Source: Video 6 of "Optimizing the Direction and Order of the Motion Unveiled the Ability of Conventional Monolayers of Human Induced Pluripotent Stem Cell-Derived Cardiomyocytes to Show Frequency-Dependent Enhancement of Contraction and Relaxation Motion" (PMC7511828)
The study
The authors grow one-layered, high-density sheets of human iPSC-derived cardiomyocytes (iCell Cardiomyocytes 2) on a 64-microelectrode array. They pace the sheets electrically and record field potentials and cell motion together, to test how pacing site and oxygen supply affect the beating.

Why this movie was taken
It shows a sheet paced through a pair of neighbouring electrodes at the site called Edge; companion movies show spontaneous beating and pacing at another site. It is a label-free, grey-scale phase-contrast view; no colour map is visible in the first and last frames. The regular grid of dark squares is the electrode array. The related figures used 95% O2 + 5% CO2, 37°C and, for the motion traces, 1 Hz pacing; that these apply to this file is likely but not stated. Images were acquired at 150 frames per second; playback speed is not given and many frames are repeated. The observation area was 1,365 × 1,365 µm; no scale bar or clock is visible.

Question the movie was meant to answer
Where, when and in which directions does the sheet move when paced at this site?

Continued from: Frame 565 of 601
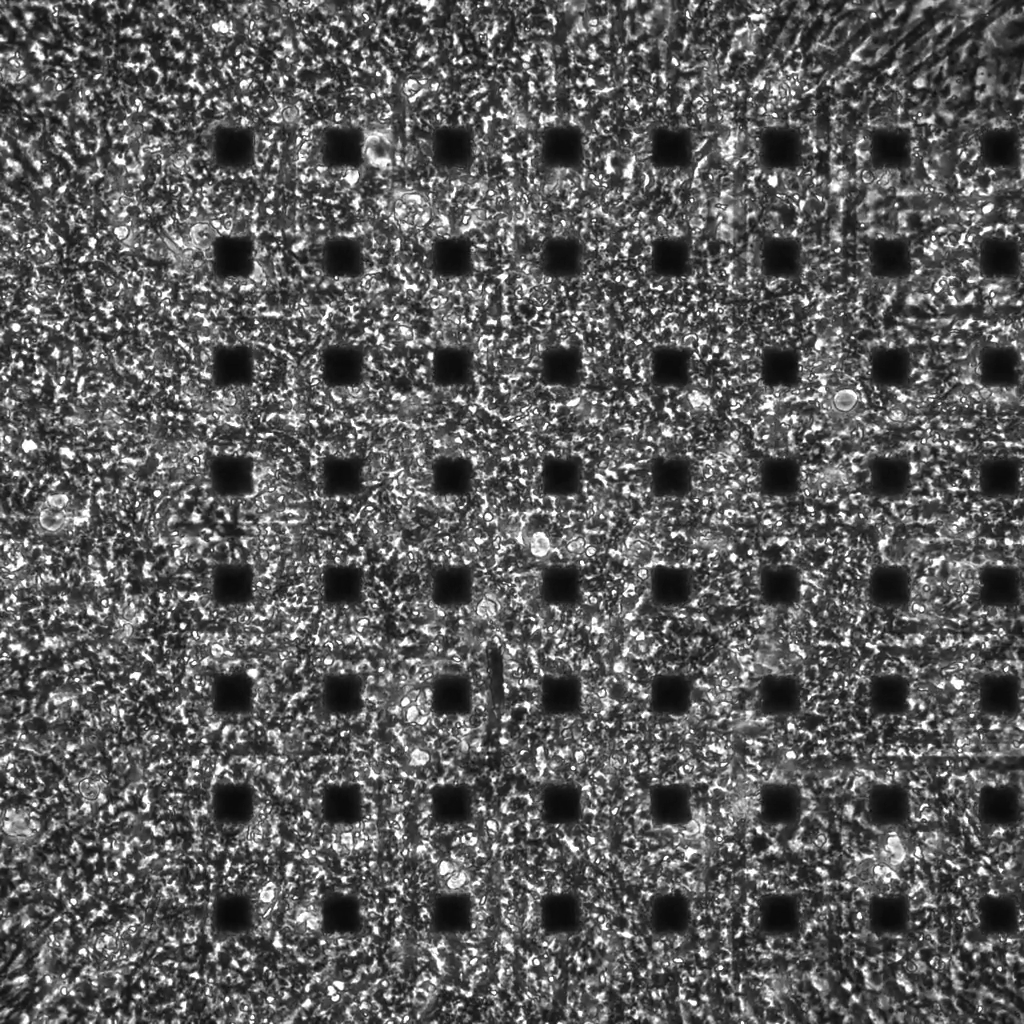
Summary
The system is a sheet of coupled human iPSC-derived cardiomyocytes. In such cells, pacing starts an action potential that spreads through gap junctions; calcium release lets myosin shorten each cell, and calcium removal lets it relax. The sheet beats five times, with onsets near frames 1, 121, 241, 361 and 481, evenly 120 frames apart. If pacing is 1 Hz, each frame stands for about 8 ms. Each beat has the same course. The cells shorten quickly, reaching about 80% of their displacement in 8 frames, and peak after about 26 frames at a median of 1.5 µm, up to 4 µm. They pass near their resting places at about 45 frames, move outward past them by about 1.1 µm at about 57 frames, and are home by about 75. They then rest for about 45 frames. The electrodes stay fixed, so this is tissue movement. The movements are too small to follow easily by eye.

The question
The movie answers it well for motion. When: five regular beats, with no dropped or extra one. Where: the whole field moves, most among the fifth and sixth electrode columns level with the dark strip and least near the point of balance. Directions: the contraction opens with almost all cells drawn toward the array corner nearest the dark strip. Within about 20 frames the meeting point moves about half a millimetre, to the middle rows between the second and third columns. During late relaxation the cells move outward instead. In the companion movie paced at the other site, the opening pull is toward a different point, about 0.8 mm away, yet the plateau is almost the same; spontaneous beats also end on that plateau. The pacing site therefore sets how contraction begins, and the sheet's own structure probably sets how it ends. The Edge pair probably lies near the corner of first convergence. The electrodes in use and the stimulus times are not marked, so capture is inferred from the steady rhythm, faster than in the spontaneous movie if both play at the same rate. The cycles are so alike that one recorded cycle shown repeatedly cannot be excluded, so five beats may not be five independent ones.

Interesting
First, the direction of pull turns within a beat. Early-activated cells may first drag slack neighbours, then be pulled back as later cells reach full force. I am sure of the turn, less sure of the cause. Calcium imaging with motion maps while pacing from several sites would test it.

Second, the sheet moves outward past rest before settling, nearly twice as far as with pacing at the other site. Tissue beyond the field may still be shortening after these cells have relaxed, or the sheet may rebound elastically. I am sure of the movement; its cause is a guess. A wider field, or a low dose of a myosin inhibitor such as blebbistatin, would help separate these.

Third, the cells return to within about 0.1 µm after each beat, which suggests elastic recovery with little slip at the attachments. Longer recordings, with beads in the sheet, would show whether this holds over many beats.

